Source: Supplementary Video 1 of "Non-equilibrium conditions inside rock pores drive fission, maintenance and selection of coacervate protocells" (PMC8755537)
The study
The authors build a cell-free model of a heated, water-filled rock pore containing gas bubbles. A thin chamber (PTFE spacer, 250 µm) between a warm sapphire window and a cooled back-plate is loaded with coacervate droplets, membrane-free droplets formed by oppositely charged polymers. They ask how the temperature difference and the gas bubble affect the droplets.

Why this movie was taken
It follows droplets near a gas-water interface under a temperature gradient. The text citing it describes carboxymethyl dextran (CM-Dex) with PDDA, 20 mM total polymer, in bicine buffer pH 8.5, warm side 49 °C, cold side 20 °C; these settings are not printed on the movie. Single-panel greyscale fluorescence, focused on the cold wall; the signal is probably 0.1% FITC-labelled CM-Dex, so brighter means more labelled polymer. The view is a 2D projection through the chamber. The black area at the top is probably the gas bubble, with liquid below. Images about every 1 s; printed clock 00:00:00 to 00:07:41 (h:min:s). Scale bar 100 µm.

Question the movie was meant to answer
How do the distribution, size and shape of the fluorescent material change over time, in the liquid and near the gas-water interface?

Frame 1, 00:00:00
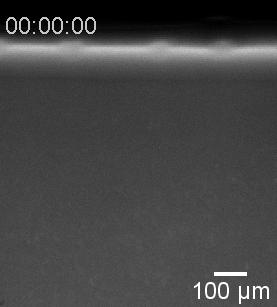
The system is a protocell model with no cells or membranes. Negatively charged CM-Dex and positively charged PDDA pair electrostatically and separate from water as coacervate droplets, polymer-rich liquid compartments that can fuse, wet surfaces and concentrate solutes. The chamber stands in for a heated rock pore. In related heated pores, the temperature difference drives convection and thermophoresis, while water evaporates on the warm side of a bubble's contact line and recondenses on the cold side, a cycle that can concentrate solutes at the interface. The experiment asks whether these fluxes gather the droplets, make them grow or fuse, or change their shape.

At the start, the polymer in the liquid is finely dispersed: the labelled CM-Dex gives a nearly even haze with no droplets resolved, probably because they are small, numerous and blurred together through the chamber depth. Along the gas boundary the signal is already several-fold brighter, in a continuous band fading over roughly 100 µm into the liquid, which is slightly dimmer just beyond it than farther away. CM-Dex-rich material has probably begun collecting there, with some local depletion behind it. However, a curved meniscus could also brighten the edge optically, so this frame alone cannot establish accumulation.

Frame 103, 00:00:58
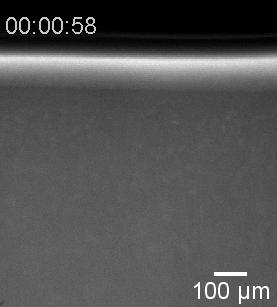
The liquid is carrying fine CM-Dex-rich material toward the gas: faint specks stream toward the interface at roughly 50 µm/s until 38 s and about 80 µm/s by 58 s, slowing to about 10 µm/s close to the bright band. This is a supply route for the interface. In a related heated air-water system, evaporation draws solutes there by capillary flow (PMC10023712); thermal convection or surface-driven flow could also do it here.

The gas bubble meanwhile advances about 35-40 µm into the liquid, mostly in a late step. Until about 41 s the boundary barely creeps and three small irregularities stay fixed along it, suggesting that the contact line is pinned on the wall. They vanish one after another by 46 s as the boundary moves inward and becomes smooth: it has depinned. Net evaporation or expansion of warming gas could drive this. The CM-Dex-rich band travels with the boundary at about the same width, so it is tied to the interface or its meniscus.

The liquid also brightens by about a quarter. Droplets may be gathering near the focused cold wall, although cooling can also raise FITC emission. Because band and liquid brighten together, preferential accumulation at the interface is still unproven, and no distinct large droplets have appeared.

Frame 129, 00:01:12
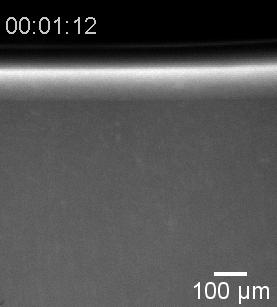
The gas bubble keeps advancing, now with its contact line sliding freely. It gains about 35-40 µm on one side of the field and 20 µm on the other in 14 s, fastest in the first few seconds, so the interface tilts slightly. Uneven wetting or a shift of the whole bubble could cause that; net evaporation or gas expansion remains a plausible driver. A faint line inside the gas moves in step with the boundary, and is probably a reflection or another edge of the meniscus.

The CM-Dex-rich band moves too, leaving no visible residue on the wall. It keeps its roughly 100 µm width and fairly abrupt inner edge, while its gas-facing rim looks slightly brighter and tighter. The advancing interface may be sweeping up polymer, but a changing meniscus could do the same.

The bulk haze hardly changes. Its faint specks appear in different places from one image to the next and cannot be followed securely in this short interval. They are probably still carried by the flow toward the gas, and do not settle and grow on the cold wall.

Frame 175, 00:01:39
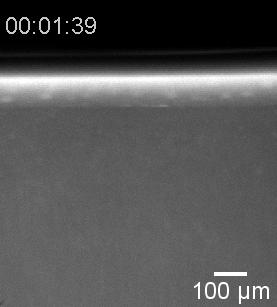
CM-Dex-rich material is now gathering into discrete clumps at the gas-water interface, while the bulk liquid stays a nearly even haze. Faint patches, roughly 20-40 µm across, appear within the bright band, first singly and then at several places in its inner half. One pair persists for at least 8 s and moves inward with the boundary, so these are not brief specks drifting through focus. By 01:39 a thin bright streak also lies along the band's inner edge. It may be polymer spread along the meniscus, or a droplet image stretched by its curvature.

A changing meniscus alone would not easily make separate patches, so local accumulation is now better supported. Local water loss and convection probably crowd small droplets together there until they cluster or fuse, though no fusion is resolved.

The gas still advances, but more slowly, about 25-30 µm in 27 s, and the interface partly levels. The band keeps its width, and its gas-facing rim brightens further.

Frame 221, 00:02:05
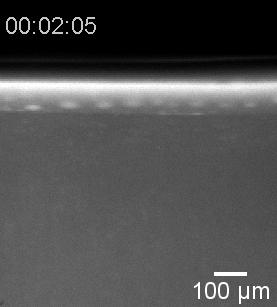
The CM-Dex-rich clumps are becoming distinct, growing brighter and forming a row within the interfacial band. They sit about 80-115 µm apart, each some 30-50 µm long and flattened along the interface. Continued local accumulation fits better than optical brightening alone. The fairly regular spacing hints that a polymer-rich ridge is breaking into beads, or that small surface-driven flow cells are collecting droplets; both are guesses.

The clumps are mobile. On one side of the field they slide along the interface by roughly 80-90 µm between 01:51 and 02:00, then drift partly back by 02:05. Those on the other side move only about 10-20 µm, so shear or convection near the meniscus is likelier than drift of the whole view. The thin streak also slides along the inner edge, sometimes appearing in two segments. No fusion is resolved.

The gas advances another 20 µm or so, carrying the row with it, while the bulk stays finely dispersed.

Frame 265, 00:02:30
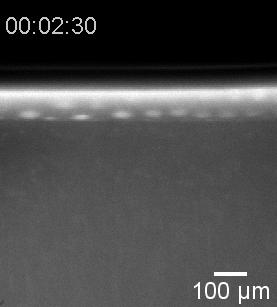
The CM-Dex-rich clumps now travel along the interface as a coherent row, nearly preserving their order and spacing. They slide about 150 µm in one direction by 02:25, advance slightly more, then slip back about 20-25 µm by 02:30 as the gas advances. Clumps at both ends of the row move alike while a new one enters behind, so flow along the meniscus, rather than separate droplet motions, probably carries them. It is more uniform than a few seconds earlier, when one end of the row moved much farther than the other.

The clumps look brighter and better defined, and fainter patches appear closer to the gas rim. Polymer is probably still gathering and condensing over more of the meniscus, but no clumps visibly fuse.

The gas advances about 20-30 µm, mostly after 02:25 and unevenly, suggesting another brief pin-and-slip of the contact line. The bulk stays finely dispersed; passing dim patches beyond the band may be polymer-poor liquid, though uneven optics could contribute.

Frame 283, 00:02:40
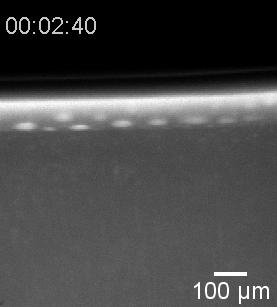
The CM-Dex-rich clumps have begun to merge, giving the first likely fusion in the movie. Two neighbours in the row, about 75 µm apart at first, draw closer by 02:35 and form a single patch roughly 80 µm long by 02:37, which persists to 02:40. Liquid coacervates are expected to coalesce this way, but one clump passing over the other at a different depth could look similar. The patch stays elongated and diffuse, so relaxation into one compact droplet is not shown.

The row slides back about 45 µm while the gas makes a rapid step, then largely returns by 02:37, mostly in a quick jump as the gas gives back a few micrometres. Movement of the contact line probably contributes to this reversing flow along the meniscus; uneven flow could have pressed the pair together. The gas gains about 30 µm on one side and 15 µm on the other, tilting the interface again.

Nearer the gas rim, two patches sharpen into a second tier of clumps, so condensation is probably spreading across the band. The bulk remains finely dispersed.

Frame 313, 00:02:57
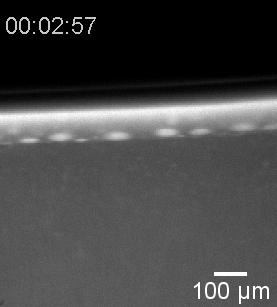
The CM-Dex-rich clumps are now merging across the two tiers. First a faint clump nearer the gas rim catches up with an inner-edge neighbour ahead of it and is lost into one larger patch by about 02:50. Then a brighter one, which starts about 50 µm behind its neighbour, catches up as the row slides, sits beside it by 02:52 and is replaced by a single larger patch from 02:55. These further likely fusions suggest that unequal flow speeds at different positions on the meniscus bring droplets together; overlap at different depths remains possible. The patches stay flattened along the interface. The patch from the earlier merger also persists as one, strengthening that reading.

The row moves about 90 µm within 2 s after 02:44, continues to 02:52, then slips back about 50 µm. It ends 100-150 µm along, with uneven spacing. The gas advances fairly steadily meanwhile, about 40 µm on one side and 25 µm on the other, and hardly moves during the 02:44 jump, so stepwise contact-line slip explains the reversals less well than I suggested; unsteady convection or surface-driven flow may contribute. The bulk stays finely dispersed.

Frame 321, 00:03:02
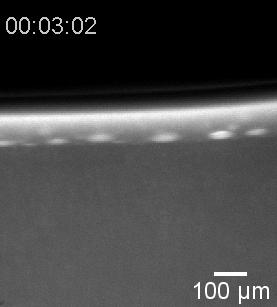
The CM-Dex-rich clumps are swept along the interface again, this time while their row stretches. Until 03:00, clumps at the trailing end hardly move, while those at the leading end slide about 25-40 µm; the whole row then surges about 85-140 µm within 2 s. Several gaps widen by roughly 20-35 µm, though the leading pair keeps its spacing of about 100 µm. Flow along the meniscus therefore varies with position and can separate droplets as well as press them together. No new fusion is seen.

The gas advances only about 10 µm, mostly before the surge, which further weakens contact-line slip as the driver. Unsteady convection or surface-tension-driven flow is likelier.

A faint patch nearer the gas rim draws ahead of its brighter neighbour and approaches the inner edge, so material probably also moves across the band. That neighbour becomes brighter and sharper, through condensation or a better focus. The clumps stay flattened, and the bulk remains finely dispersed.

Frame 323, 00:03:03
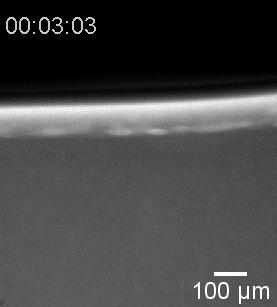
The gas bubble abruptly gives ground for the first time. Its boundary retreats about 20-25 µm toward the gas within 1 s, by the same amount along the whole visible stretch, and the CM-Dex-rich band follows at nearly constant width. A sudden gas contraction or a shift of the whole bubble fits an even retreat better than a local contact-line jump; a small shift of the view is also possible, but would not alone rearrange the clumps. Retreat this fast is unlikely to come from gradual recondensation.

The clumps change spacing and become mostly dimmer and less sharp, while a thin streak about 150 µm long appears along one stretch of the inner edge. Meniscus flow has probably displaced them and drawn some polymer out along the edge, though fast motion during exposure, tilting or defocus could contribute. They cannot be followed securely across this jump, so neither their direction nor any fusion can be assigned. Bubble motion therefore remains a possible driver of some surges, despite my last note. The bulk stays finely dispersed.

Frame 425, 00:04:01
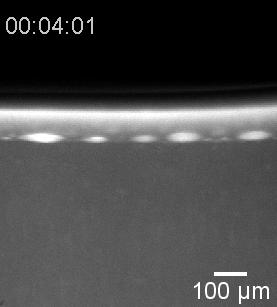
The CM-Dex-rich clumps have matured into distinct, bright droplets, and the flow along the meniscus carries them as an orderly train. After the jolt the whole row runs forward about 150 µm by 03:13, slowing as it goes. One neighbouring pair can then be followed onward: it travels about 425 µm in the same direction in 48 s, unevenly and with no sampled reversal, while its spacing stays near 210 µm. Flow is now more coherent, as a sustained convective or surface-driven current would produce.

The tracked droplets lengthen from about 75-80 to 100 µm and brighten, and a larger one, about 130 µm long, has entered behind them. Continued polymer capture and coalescence probably drive growth, though spreading or sharper focus may add to it. Two stacked patches become one compact droplet between 03:42 and 04:01, another likely fusion. Tiny beads persist between the large droplets and may feed them. The streak seen at 03:03 lasts as an elongated droplet with a thin tail until the flow carries it to the edge of view at about 03:13.

The gas regains about 5-10 µm on one side and 30 µm on the other, levelling the interface. The bulk stays finely dispersed, so visible droplet growth remains confined to the interface.

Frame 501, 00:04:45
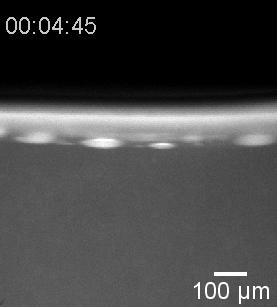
The flow along the meniscus still carries the CM-Dex-rich droplets as a train, but not as a one-way current. They advance in the direction seen before, by about 105-165 µm by 04:15, slip back about 150 µm by 04:23, then move forward again for a net gain of about 190-220 µm. The sustained current I inferred at 04:01 is therefore still unsteady. Its fast forward surges, at 04:08 and 04:31, coincide with gas retreats of about 5-10 µm, and the backward slide with a similar advance, so bubble or contact-line motion may help drive them. The gas then advances another 10-20 µm while the train nearly stands still, so convection or surface-tension-driven flow probably acts as well.

A faint droplet and its larger neighbour, about 120 µm apart, draw slightly closer by 04:23 and are replaced by one broad droplet by 04:31. It persists to 04:45, which supports fusion over a brief overlap in depth. A rounder droplet lies nearer the gas rim, so flattening probably depends on position on the meniscus.

The rim and droplets hold their brightness until 04:44 and dim only at 04:45, with faintly doubled outlines, so fast motion during exposure is likelier than polymer loss. The bulk stays finely dispersed.

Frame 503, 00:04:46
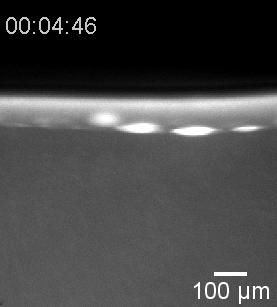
The gas bubble abruptly gives ground again, much as at 03:03: its boundary retreats about 30-40 µm within 1 s, evenly along the visible stretch, and the CM-Dex-rich band follows, slightly narrower. Sudden gas contraction or a shift of bubble or view could cause this; gradual recondensation could not plausibly act so fast.

The droplet train is rearranged at the same moment. Four bright droplets now sit about 100-165 µm apart, while the stretch behind them holds only faint material. Their order and relative sizes fit the earlier train, with the rounder droplet that was at its rear, swept 260-320 µm along the interface and compressed. That is faster than any earlier surge, so identities remain probable rather than certain, and no fusion can be assigned. The boundary keeps its tilt and curvature while the droplets move along it, so a sideways shift of the view alone would not explain this.

The droplets are again bright and sharp, much as just before the blurred image at 04:45, so their dimming then was momentary. The rounder droplet lies nearer the gas rim, with flattened ones at the inner edge. The bulk stays finely dispersed.

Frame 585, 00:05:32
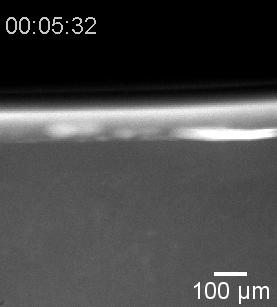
Neighbouring CM-Dex-rich droplets draw together and join into one elongated polymer-rich body, the clearest sign of coalescence so far. The rounder droplet and the two flattened ones ahead of it stay recognisable as they approach, the flattened pair closing from about 165 to 135 µm. The gap between that pair brightens steadily from 05:13 into a bridge by 05:24, when the rounder droplet also touches its neighbour and sits nearer the inner edge. By 05:29 the gaps have filled in a sharp image, leaving a body about 300 µm long. It has not rounded up, probably because flow and meniscus confinement stretch it.

The train slips back about 30-50 µm by 04:54, then makes two forward surges around a pause, the first about 100 µm within 1 s at 04:59 with a small gas retreat, so unsteady flow is still pressing droplets together. Doubled outlines at 05:08 last one image and are motion blur, not fusion. A new round droplet joins the row behind; it and its neighbours look doubled and diffuse at 05:32, again probably from fast motion.

The gas readvances about 35 µm on one side and 15 µm on the other, tilting the interface. The bulk stays finely dispersed.

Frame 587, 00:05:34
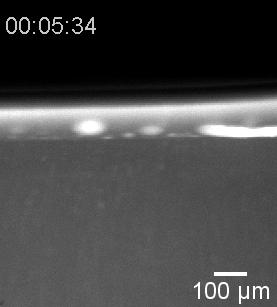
The meniscus flow sweeps the CM-Dex-rich droplets forward together again: the round droplet, a smaller one ahead of it and the trailing end of the long merged body each move about 70-85 µm in 2 s. Their shared displacement fits transport by the flow. The gas boundary meanwhile retreats only about 5 µm, across the flow direction.

The round droplet is compact and bright again, about 90 µm long and 50 µm tall. Its doubled, diffuse look at 05:32 was therefore momentary, probably fast motion during exposure. The merged body is still continuous now that the image is sharp, as it was just before the blur, so coalescence holds. A shallow dip in its gas-facing side may be a remaining neck between fused droplets that have not fully relaxed.

Tiny beads reappear along the inner edge between the large droplets, possible material for further growth. The bulk stays finely dispersed.

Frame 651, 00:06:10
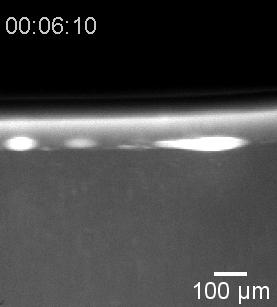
The merged CM-Dex-rich body is partly relaxing, as a coalesced viscous liquid should. The dip in its gas-facing side becomes shallower from 05:46 and is gone by 06:10, probably as interfacial tension closes the remaining neck, strengthening the fusion reading. It does not round up: its whole length is in view by 05:52 and stays near 280 µm, with a thick leading part and a drawn-out tail. Flow and meniscus confinement probably hold it stretched.

After pausing until 05:39, the train reverses, quickly to 05:52 and then slowly. The two smaller droplets slip back about 205-215 µm, but the body's tail only about 135 µm, so the train stretches. Drag or position may make the large body lag. No new fusion is seen.

The gas advances about 30-35 µm, and the round droplet nears the inner edge yet stays compact, so position alone does not set flattening as I suggested. The bulk stays finely dispersed.

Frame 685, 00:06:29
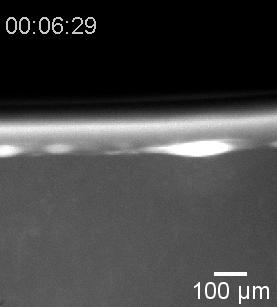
The meniscus flow rocks the CM-Dex-rich droplets back and forth, only loosely related to the gas boundary. The smaller droplets slip back about 45-65 µm by 06:18 as the gas advances about 10 µm and then eases back slightly. They jump forward about 50 µm within 1 s at 06:19 while the gas hardly moves, then slip back about 60 µm by 06:29 as the gas readvances about 5-10 µm. Slow backward drift thus tends to accompany gas advance, but the jump does not need bubble motion, so an unsteady current along the meniscus probably contributes. The large merged body again shifts less than the smaller droplets, so simple drift of the view cannot explain it all.

The body continues to reshape: its thick part becomes shorter and more bulged toward the liquid, while its trailing tail thins. Interfacial tension is probably drawing polymer into the thick part, although total length stays near 260-280 µm and a changing meniscus tilt could contribute. Another droplet enters ahead, but none fuse. The bulk stays finely dispersed.

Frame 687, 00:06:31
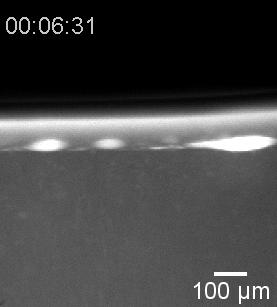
The meniscus flow throws the CM-Dex-rich droplets forward as the gas gives ground, one of the fastest surges that can be tracked securely. In 2 s the large merged body and the thin streak behind it move about 130-140 µm and the two smaller droplets about 135-155 µm, while the gas boundary retreats only 10-15 µm. Several earlier fast forward surges, at 04:08, 04:31, 04:59 and 05:34, also came with small retreats, so a link between sudden bubble or contact-line motion and fast surges looks plausible. A pulse of convection could still move both, and the slower drifting is not tied to the gas in this way.

This time the large body nearly keeps pace, so its earlier lag is not a fixed effect of size; position in an uneven flow may matter more. It stays about 260-280 µm long, with a thick front and tapered tail, so the surge neither stretches nor breaks it. The second small droplet looks brighter and sharper, too quickly for growth, so focus or less motion blur is likelier. No droplets fuse, and the bulk stays finely dispersed.

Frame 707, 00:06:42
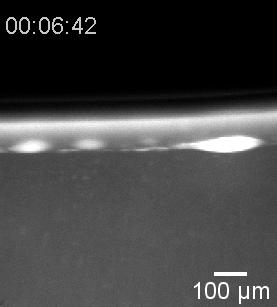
The meniscus flow carries the CM-Dex-rich droplets slowly back again, undoing part of the surge and drawing the train out. The two smaller droplets slip about 50-65 µm, but the large merged body only about 40 µm, so its gap to the nearer droplet widens by roughly 20 µm. The smaller pair closes by about 10 µm. A faint patch nearer the gas rim also outpaces the thin streak on the inner edge, so flow speed probably varies across the meniscus as well as along it.

The link to bubble motion is looser than I suggested. Nearly half of the slip comes by 06:34 with no clear gas advance; after a slight forward rebound, the rest accompanies a 10-15 µm advance, mostly after 06:38. Contact-line motion may add to an unsteady background current.

The body stays about 270 µm long with a slightly deeper front and fainter tail, compatible with continued relaxation or a tilt change. No droplets fuse, and the bulk stays finely dispersed.

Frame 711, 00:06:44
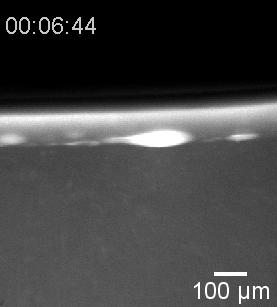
The meniscus flow abruptly throws the CM-Dex-rich droplets backward, the fastest reversal that can be followed securely, as the gas bubble retreats about 20-25 µm. Nearly all of it occurs by 06:43. The large merged body moves about 200-215 µm and the smaller droplet behind it about 235 µm, so their gap widens and one trailing droplet leaves the field. A small flattened droplet comes into view ahead, probably the one seen entering at 06:29.

Retreat here accompanies backward motion, so the pairing I drew at 06:31 does not hold as a rule. A jump of the contact line or whole bubble could drive flow either way; a sudden shift of the view could contribute, but would not alone widen the gap.

At 06:43 the body looks doubled, probably from motion during exposure, but it is single again at 06:44. It stays about 265-270 µm long with its tail attached, so it survives the jolt intact. No droplets fuse, and the bulk stays finely dispersed.

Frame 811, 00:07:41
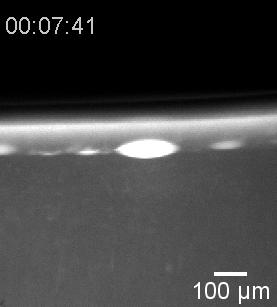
The large merged CM-Dex-rich body finally relaxes into a compact, smooth lens, shortening from about 265 to 190 µm while its thick part deepens only slightly. Its tail fades and is no longer clearly continuous with it by about 07:06. Interfacial tension probably draws some polymer in, but the rest seems to pinch off: the streak behind the body breaks into patches. Two neighbouring patches then draw together and join between about 07:05 and 07:22 into one bright droplet about 60 µm long. Breakup of the thin parts is thus followed by small-scale coalescence. The brief smear at 07:31 is probably motion blur.

The train jumps back about 50 µm within 1 s at 06:52 and recovers by about 06:58. The gas then advances about 25 µm overall, mostly from 07:04 to 07:13 while the droplets stay nearly still. Afterwards they slip back until 07:30 and jump partly forward again, so contact-line motion and flow are not tightly coupled. No large droplets fuse.

By the end, large polymer-rich droplets occur only at the gas-water interface, while the bulk stays finely dispersed. This supports local accumulation and coalescence there. The early streaming of specks toward the gas shows one supply route; evaporation is not seen directly.

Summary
CM-Dex and PDDA form membrane-free liquid droplets by charge pairing. In related heated air-water systems, evaporation on the warm side draws solutes to the interface by capillary flow, and convection and surface-tension-driven flow add to it once assemblies reach tens of micrometres (PMC10023712). Here, faint specks stream toward the gas at roughly 50-80 µm/s early on, slowing near the band, so the interface is fed by flow; evaporation itself is not seen. At 00:00:00 the polymer is a fine haze with a brighter interfacial band. The gas then advances roughly 200-235 µm overall, mostly before 03:03, with abrupt retreats at 03:03, 04:46 and 06:43-06:44, and the band moves with it. Clumps appear by 01:39 and form a row by 02:05-02:30. Unsteady flow along the meniscus carries them back and forth, and likely fusions begin at 02:37. By 04:01 distinct droplets 75-130 µm long have formed. Between 05:13 and 05:29 neighbours bridge and join into a body about 300 µm long, which survives later surges. It loses its neck by 06:10 and its tail after 06:44, ending at 07:41 as a lens about 190 by 55-60 µm.

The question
Large droplets appear only at the gas-water interface. There they progress from a diffuse band (00:00:00) to flattened clumps 30-50 µm long (02:05-02:30), droplets 75-130 µm long (04:01), a tailed body near 280 µm (06:10) and a compact lens (07:41). The liquid brightens modestly early on but stays finely dispersed. The movie answers clearly for visible distribution, size and shape at the interface, and partly for cause. Fusion is best supported at 05:13-05:29, where a bridge brightens and the gaps fill in sharp images; earlier mergers could be overlap in depth. Meniscus optics and saturated droplets prevent measuring polymer content, and without an isothermal or bubble-free control the temperature difference is not shown to be necessary.

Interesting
1. Droplets travel along the interface in surges and reversals. Several fast surges coincide with small gas retreats, but the slower drift shows little relation to gas motion, so unsteady convection or surface-tension-driven flow probably acts too. Such motion could promote encounters between protocells. I am confident of the motion, unsure of the driver. Tracer beads, side-view imaging, vibration isolation and varied temperature differences or surfactant would test it.

2. The merged body's thin tail separates and becomes patches, two of which join by 07:22 into a droplet about 60 µm long. Fusion and fission might thus coexist, allowing content to be mixed and redistributed. Confidence is moderate, because tilt or defocus could hide a connection. Faster confocal imaging, with two differently labelled populations, would test it.

3. The largest droplets sit along the band's inner edge, not its gas-facing rim. The inward-streaming specks slow near there, so a flow stagnation zone could trap them; meniscus geometry or wetting of the cold wall could too. The position is clear in projection, the mechanism a guess. Confocal depth sections and altered wall coatings would test it.

